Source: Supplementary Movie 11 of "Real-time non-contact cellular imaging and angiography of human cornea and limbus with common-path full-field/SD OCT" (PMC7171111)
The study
The authors build an optical microscope that images the surface of the living human eye without touching it, and use it on the cornea, limbus, sclera and tear film of three healthy adult volunteers.

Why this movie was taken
It is part of the tear film imaging, and concerns a half-blink, in which the eye does not close completely. For tear film imaging the reference arm was blocked, so the instrument worked as a conventional reflection microscope with 850 nm light. A stray-light image was subtracted to raise contrast. No dye or eye drops were used; grey level is directly reflected light, and interference within the tear lipid layer can produce patterns. Single face-on view, about 1.25 mm across. A clock in seconds is at top right, reading 0 s in the first frame and 1 s in the last. The scale bar is unlabelled, probably 400 µm as in the matching figure. The frame interval is not stated.

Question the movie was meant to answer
What happens to the tear film, and to anything visible in it, around a half-blink?

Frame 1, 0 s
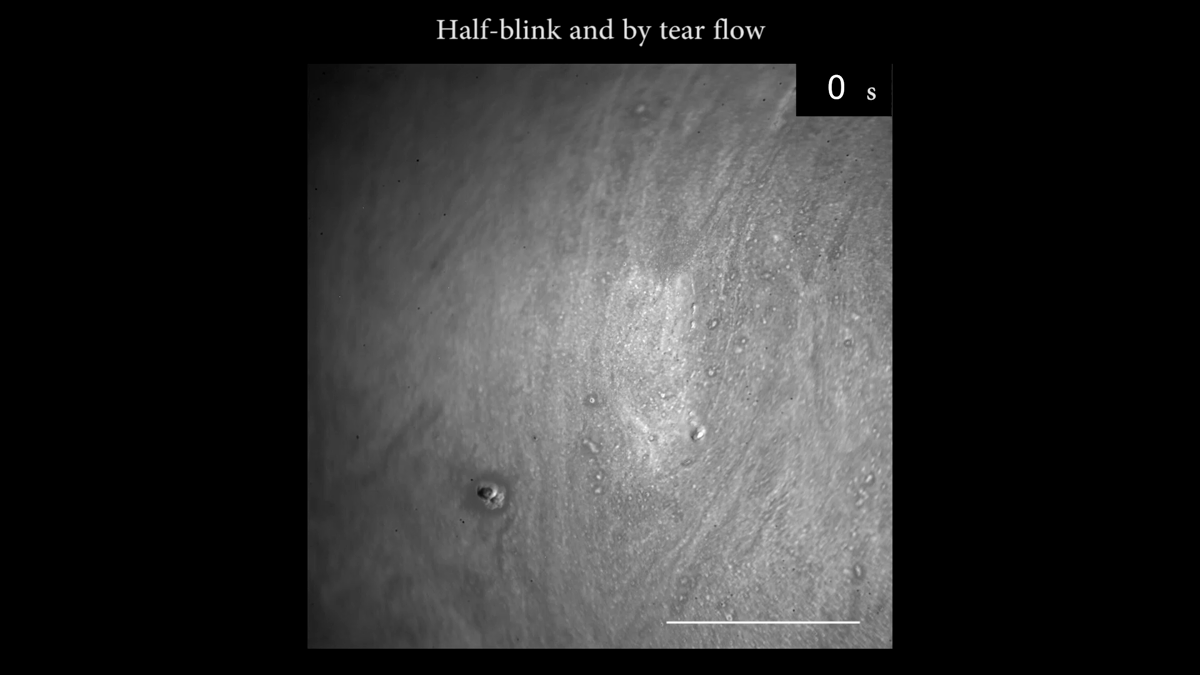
The tear film is a layer of fluid a few micrometres thick that keeps the cornea smooth, wet and supplied with oxygen. Mucins anchored to the surface epithelium make the cornea wettable, lacrimal glands supply the watery bulk, and meibomian glands in the lids add a lipid skin, typically tens of nanometres thick, that stabilises the film and slows evaporation. Each blink shears and compresses this lipid, and afterwards it respreads, drawing fluid along by surface-tension gradients. In a half-blink the upper lid turns back before meeting the lower lid, so the movie tests how much an incomplete stroke moves or renews the film and its debris.

At this moment the eye is open and the film looks continuous, with no clear dry break. The lipid layer is uneven: long oblique streaks, probably thickness variations drawn out by an earlier blink or by flow, run among fine grains and small ringed bodies, perhaps lipid droplets. A larger irregular particle, roughly 60 µm across, could be a shed epithelial cell, mucus clump or foreign debris; its dark halo may mark film distorted around it. The particles make natural flow tracers, but a single frame cannot show whether they are moving.

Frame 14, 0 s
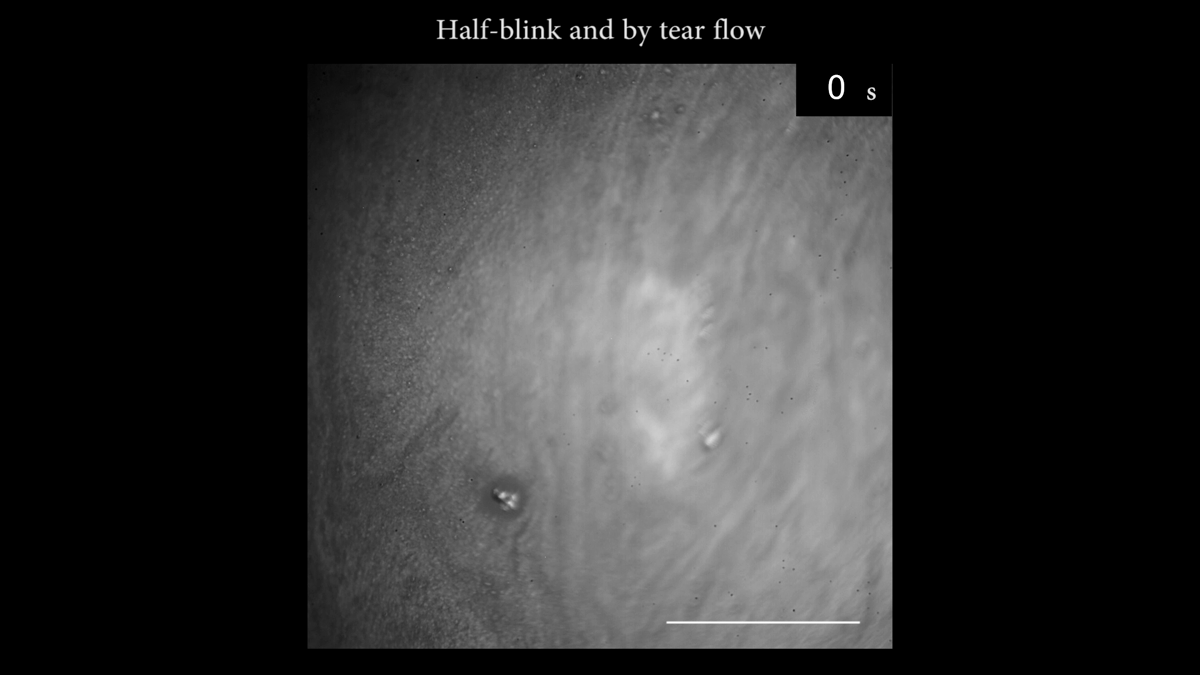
The eye has moved slightly, mostly along the viewing axis, while the tear film itself has stayed largely intact; the half-blink has not visibly reached this patch. Fine grains and droplets over the central film blur abruptly, while grains toward the dimmer flank become sharp. Because the cornea is curved, a small axial movement brings a different part of its surface into focus, so the droplets are defocused rather than wiped away or dissolved. The broad lipid patch and the oblique streaks persist, arguing against a lid stroke, which would probably shear and redistribute them.

The large particle, the smaller bright body and the lipid patch all shift roughly 30–40 µm in nearly the same direction. That shared displacement fits eye movement better than local tear flow, although a coherent drift of the film cannot be excluded. Fixational movement, pulse or breathing could cause it, or perhaps the slight globe retraction known to accompany blinks. The large particle keeps its dark halo, supporting a distortion of the film tied to it.

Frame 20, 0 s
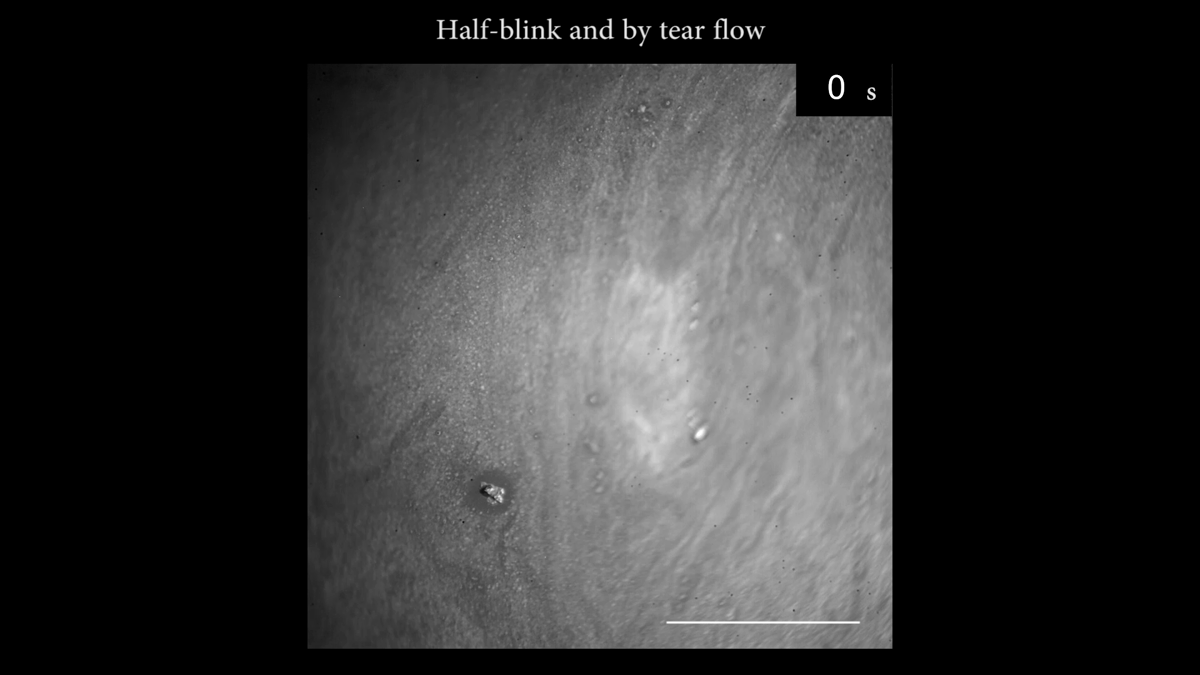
The eye has moved again and carried the tear film with it, while the film's own pattern holds; the half-blink still has not swept this patch. The large particle, the bright bodies beside the lipid patch, the ringed droplets and a dark streak all shift about 25-35 µm in nearly the same direction. Shear or respreading would probably have changed the spacing between them, though uniform film drift remains possible. The tiny dark specks that stay fixed belong to the optics, so they are not tear debris.

Grains and ringed droplets sharpen again closer to the centre, which supports the earlier reading that they were defocused by axial eye movement, not lost. With focus regained, the large particle looks rough-edged and its dark halo, roughly 80-90 µm across, contains few grains. The particle may be drawing fluid into a small meniscus that thins the film around it, or displacing the nearby lipid; reflectance alone cannot separate these.

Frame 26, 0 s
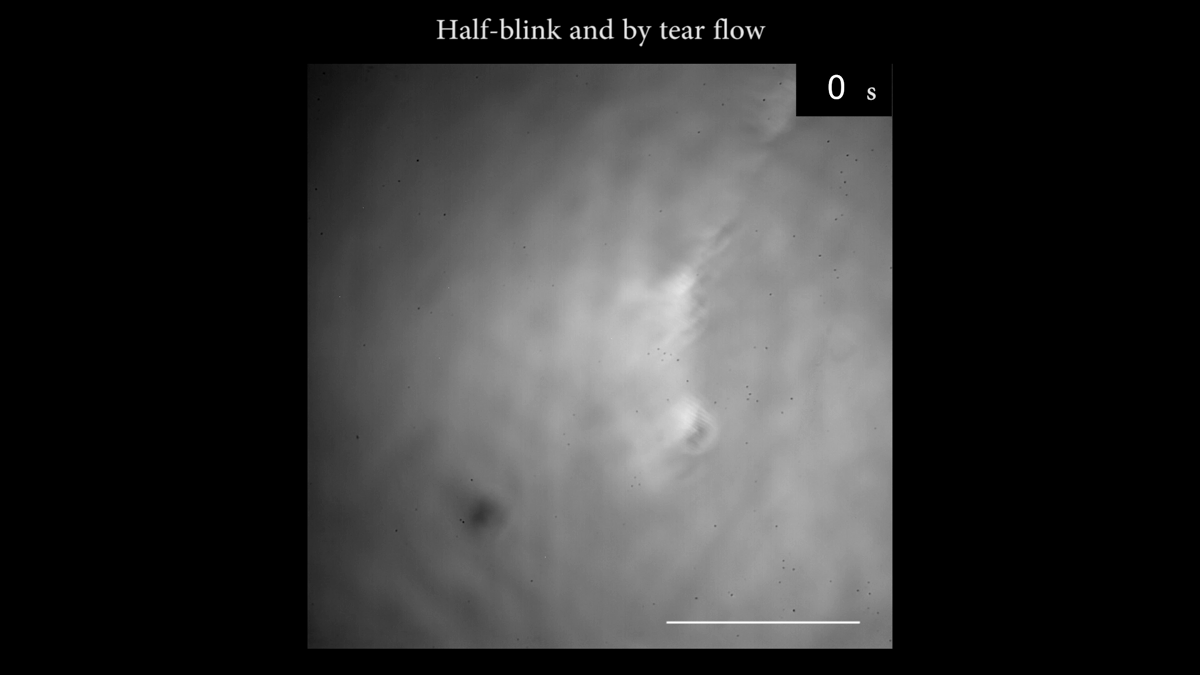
The globe has probably just been displaced along the viewing axis, carrying the whole tear film out of focus. Grains, droplets and streaks are sharp in one camera exposure and lost in the next, roughly 0.1 s later, so the change is fast. Known globe retraction during blinks, about 0.4-1.1 mm in two people during short blinks [PMC8751851], makes early lid action a plausible cause, although a small head movement would do the same. No lid margin or lashes cross the patch and the reflection does not dim, so the half-blink's stroke itself is not yet seen.

The film has probably not been swept clean. The bright lipid patch persists as a haze, the bright body beside it spreads into a ringed blur, and the large particle with its halo merges into one dark spot. This spot lies roughly 50 µm from the particle's former position while the bright body and the patch hardly move. Differential tear flow could explain that, but defocused reflection from a curved cornea can also shift features unequally, so flow is unproven. A jagged oblique edge now stands out above the patch, perhaps a lipid-thickness step or a wrinkle in the film.

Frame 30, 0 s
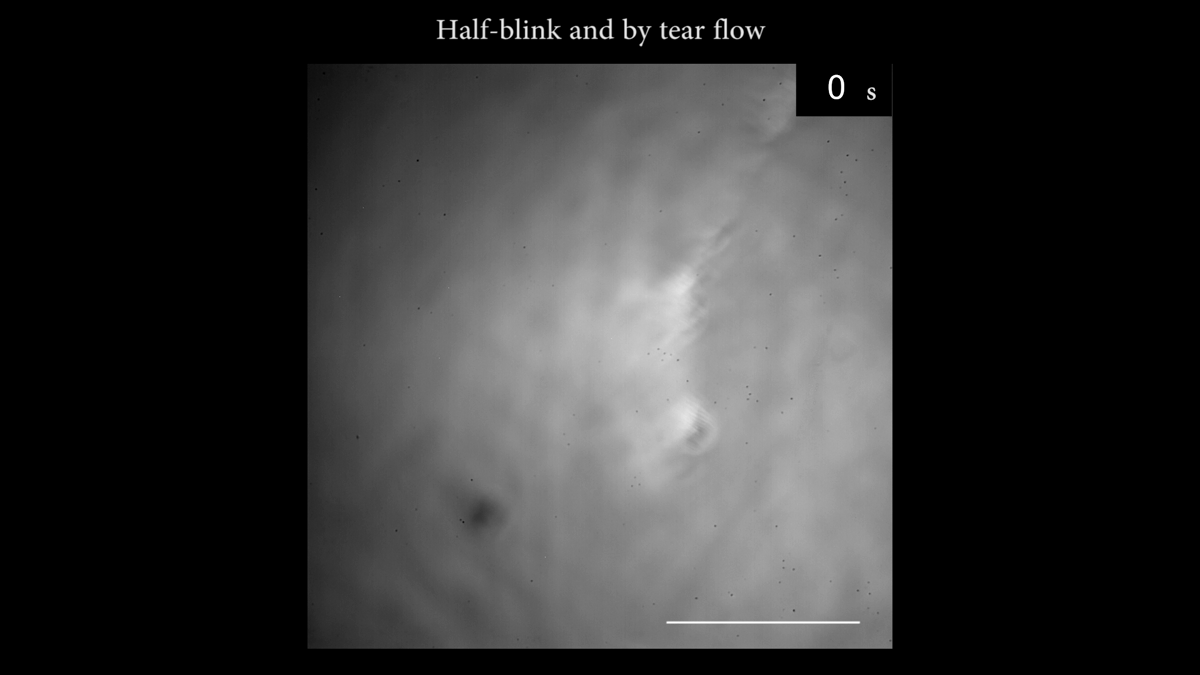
This interval gives no new view of the eye or its tear film, because it falls within a single camera exposure that the movie simply holds. The unchanged dark spot, ringed blur and jagged edge therefore say nothing about whether the globe has settled, whether the tear film is still flowing, or whether the edge is a lasting lipid step.

That sampling matters for the biology. Fresh images arrive only about every 0.1 s, while short blinks in other work last about 0.15 s in all [PMC8751851]. A half-blink's lid could therefore turn back within one or two exposures, and flow while it moves would appear as a jump between images. The absence of a lid margin or lash shadow here does not show that the lid is still.

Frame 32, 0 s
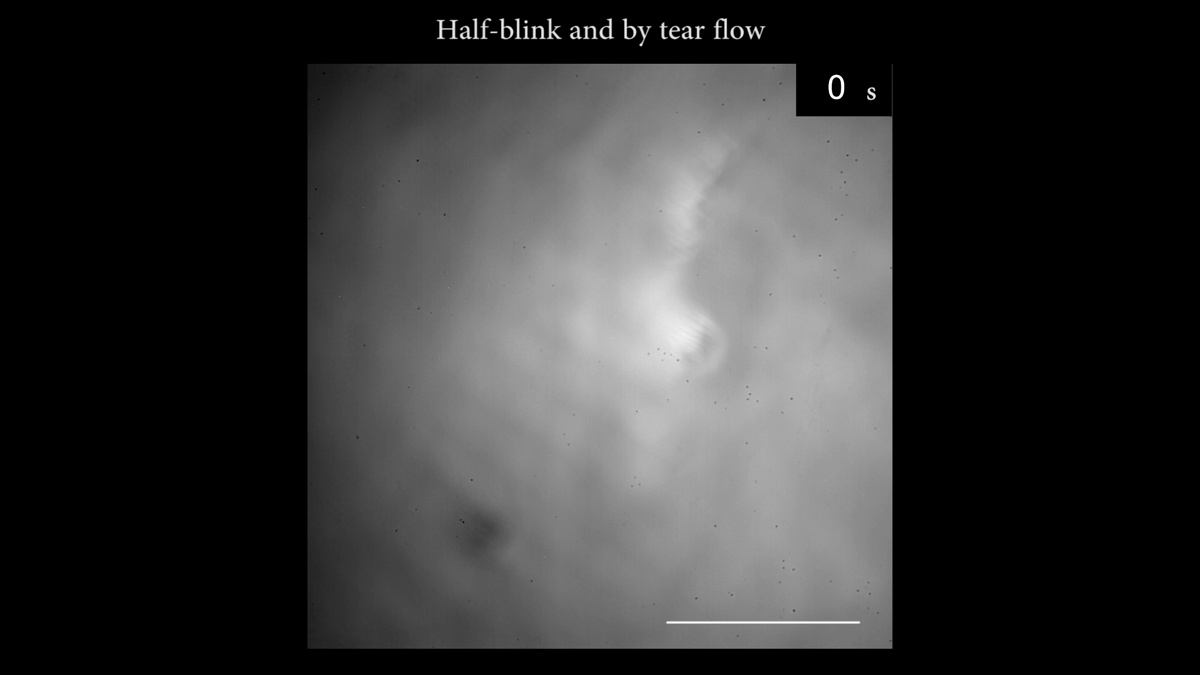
The half-blink is probably now dragging the tear film, because one strip of it jumps while its neighbours barely move. The ringed blur of the bright body and the bright upper edge of the lipid patch, some 250-300 µm apart, shift together by about 180-200 µm along the patch's long edge. Droplets on the large particle's side, still visible as dark smudges, move only about 20 µm, and the particle's broadening dark spot moves about 40 µm roughly the opposite way. A globe sliding sideways would carry all of them together. The jump falls between two exposures about 0.1 s apart, so the strip averaged close to 2 mm/s.

Lid traction transmitted through the lipid is a likely driver. The eye is still farther out of focus, and a tilted cornea could exaggerate the distance, but uneven blur should not readily move two well-separated parts of one strip by nearly the same amount. The jagged edge, now a smoother, curving boundary, has travelled with the strip, so it probably belongs to the patch's margin. The reflected light stays bright and no lid margin or lashes appear, so the lid has not covered this patch in any exposure so far; in the study's full-blink recording the field goes dark.

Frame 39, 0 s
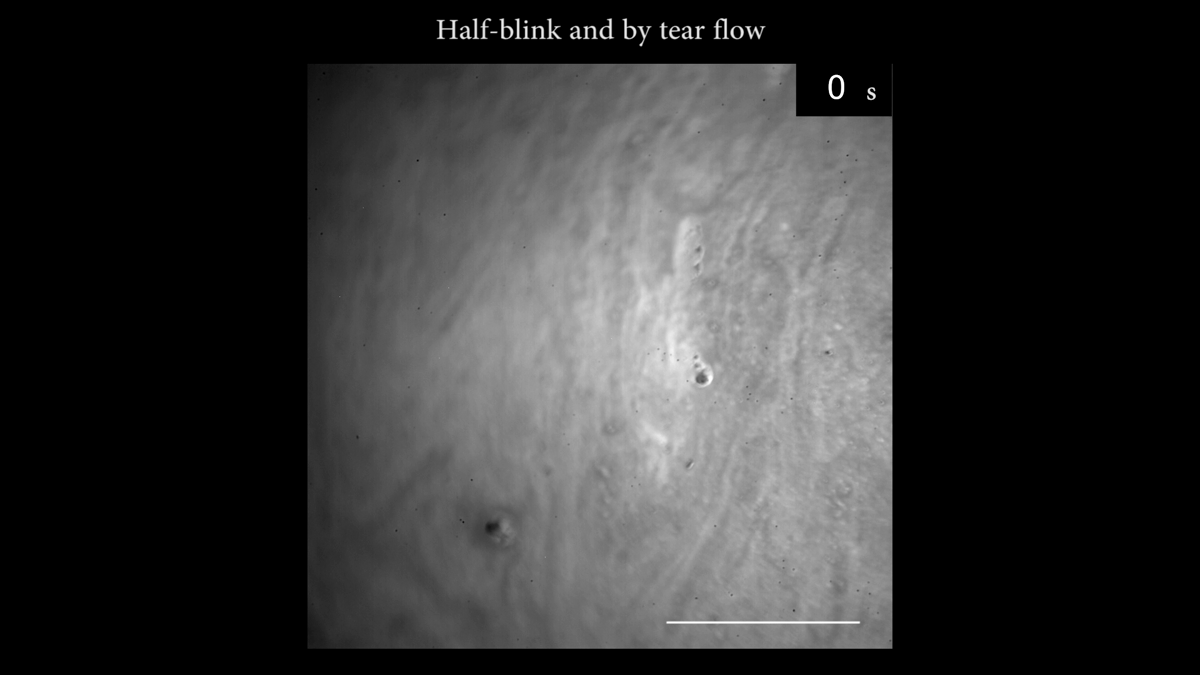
The eye has returned close to its focal depth, and the tear film proves to be in place but sheared. Grains, ringed droplets and streaks are visible again. The large particle is a dark core with a bright crescent inside its halo, about 40 µm from its blurred spot. The rounded body, about 40 µm across, is the bright body from beside the lipid patch. An elongated body, roughly 130 µm long with small dark pits along one side, appears to be the end of the patch's droplet-lined margin, now standing out as a blunt tongue. The pits are the bright beads seen there earlier, and their distance to the rounded body is almost unchanged, so this strip moved as one piece.

Compared with the last sharp view, the strip lies about 110 µm along its own axis, while the particle and droplets on its side lie about 55-80 µm the opposite way. The particle-to-rounded-body distance has grown from about 445 to 535 µm. A dark fleck just behind the rounded body hardly moved, so the gap between these neighbours tripled from about 60 to 180 µm. Tilt or defocus could hardly separate features so close together, so the film itself has probably been stretched there. The strip is already about 60 µm back from its blurred peak position. Lid traction is the likely cause, but no lid is visible.

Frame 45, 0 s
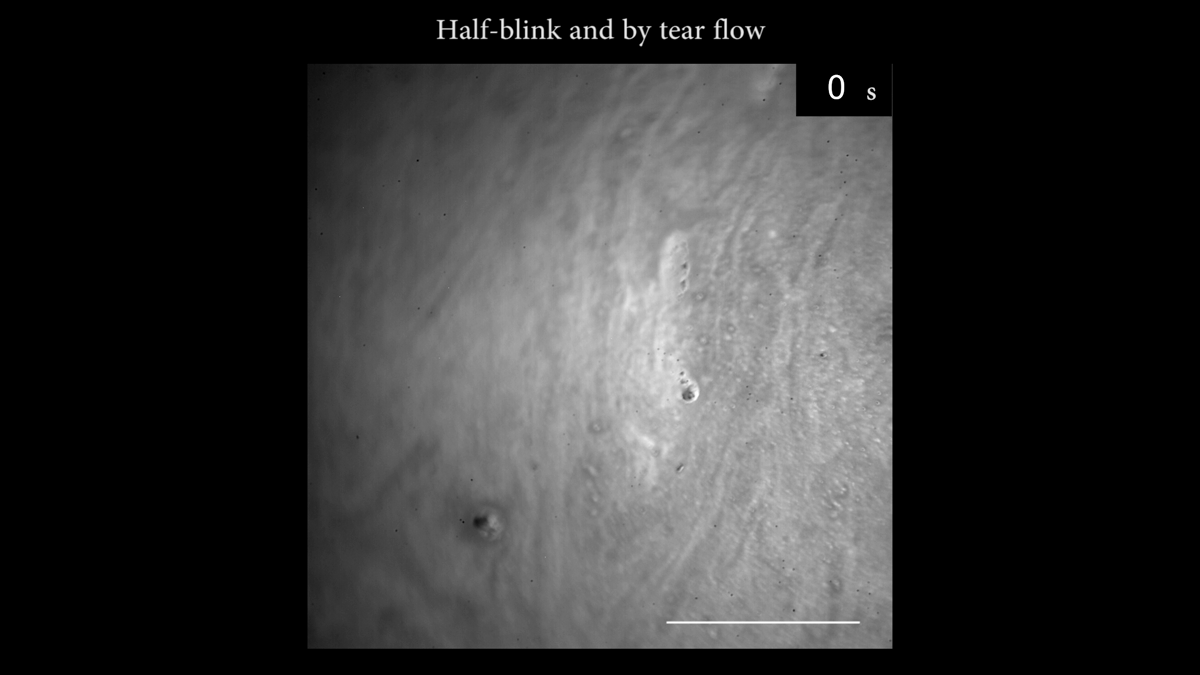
The displaced strip of tear film is now sliding back toward its place before the blur, over a cornea that is also moving. The elongated and rounded bodies travel together by about 40-45 µm, and droplets beside them follow nearly the same course. The large particle moves only about 25 µm on a different heading, bringing it roughly 25-30 µm closer to the rounded body, while droplets on the far flank hardly move. The rounded body also nears the dark fleck behind it, from about 180 to 155 µm.

A rigidly moving globe should not change these spacings. Because the motion undoes the earlier displacement, elastic recoil of a cohesive lipid skin is a plausible driver, with surface-tension gradients or the returning lid as alternatives. Grains and ringed droplets are still sharpening, so residual focus change on the curved cornea may contribute. Both bodies keep their shape and pits, so this part of the film moves with little internal strain. No lid margin is visible.

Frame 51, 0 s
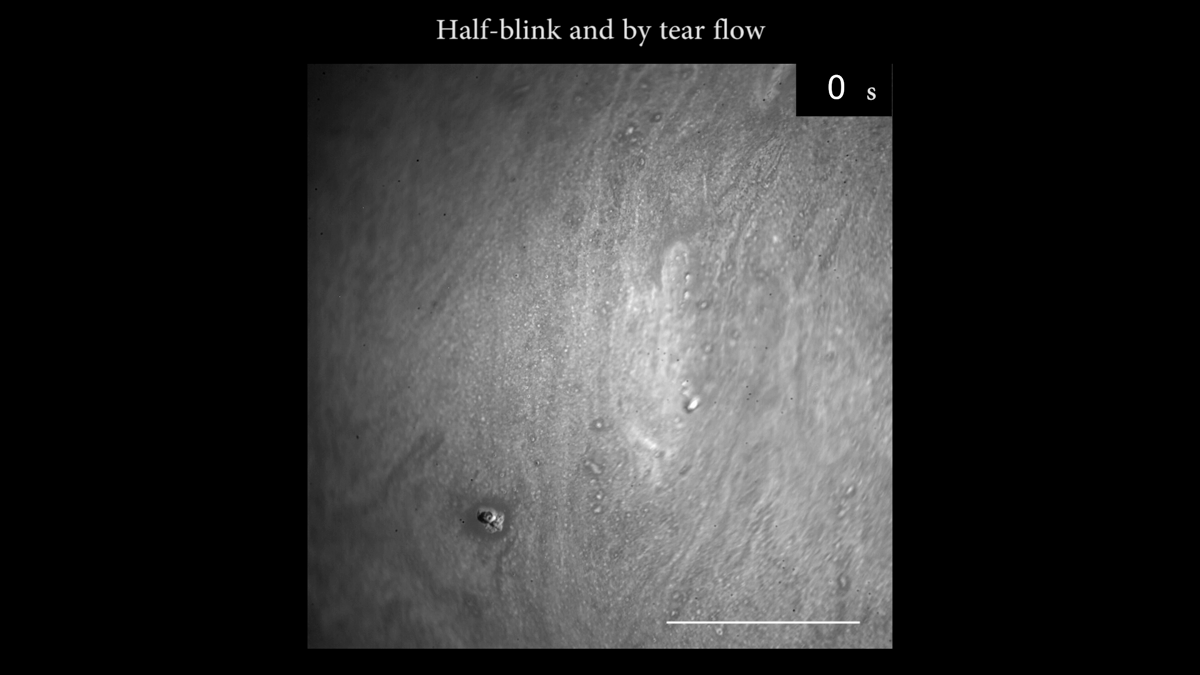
The cornea has moved along the viewing axis again, refocusing a different part of its curved surface, while its tear film stays continuous. Grains and the large particle sharpen across the central and dimmer regions, whereas grains on the far flank lose definition. The rounded body turns from dark-centred to bright, and the pits beside the elongated body become bright spots. They therefore probably refract light like tiny lenses, as droplets or bubbles might, so the "dark pits" I described were partly a focus effect.

The strip keeps sliding back, but more slowly. The two bodies and an adjacent droplet advance about 15-25 µm together, while the bright lipid ridge nearby hardly moves and the large particle shifts only about 10 µm, nearly the opposite way. Its gap to the rounded body closes by another 20 µm or so. The focus change could distort this one step, but the strip's remaining displacement is real. The bodies are about as sharp here as in the first view, yet the rounded body still sits about 140 µm from the dark fleck that was then only 60 µm behind it. No lid margin is visible.

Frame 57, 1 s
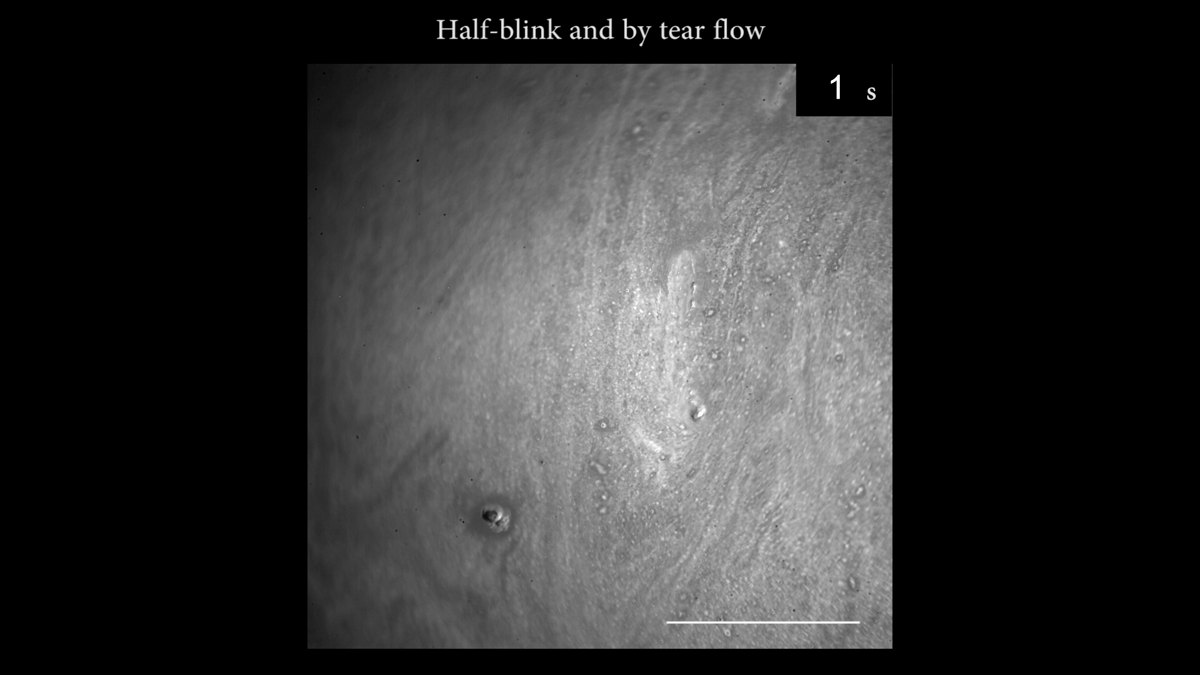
The tear film is still sliding unevenly over the cornea while the eye makes another small movement. All trackable features share a sideways shift of roughly 10-20 µm, as a moving globe would give. The two bodies and the droplets beside them also advance about 15-20 µm along the elongated body's axis, a component nearly absent in the large particle, its nearby droplets and the far-flank droplets. That is the displaced strip returning past its surroundings, with film elasticity, surface-tension gradients or lid traction as possible drivers.

The eye's axial movement has reversed, blurring the large particle and dim side while sharpening far-flank grains. The gap between the particle and rounded body nevertheless closes by another 10 µm or so. Focus across the patch now closely matches the first view, yet the strip still lies about 90-100 µm from its starting place relative to the rest of the film. Defocus can therefore be set aside as the cause, and a small tilt could not separate the rounded body from the fleck beside it. The bright pits and rounded body regain dark cores, supporting lens-like droplets or bubbles. No lid is visible.

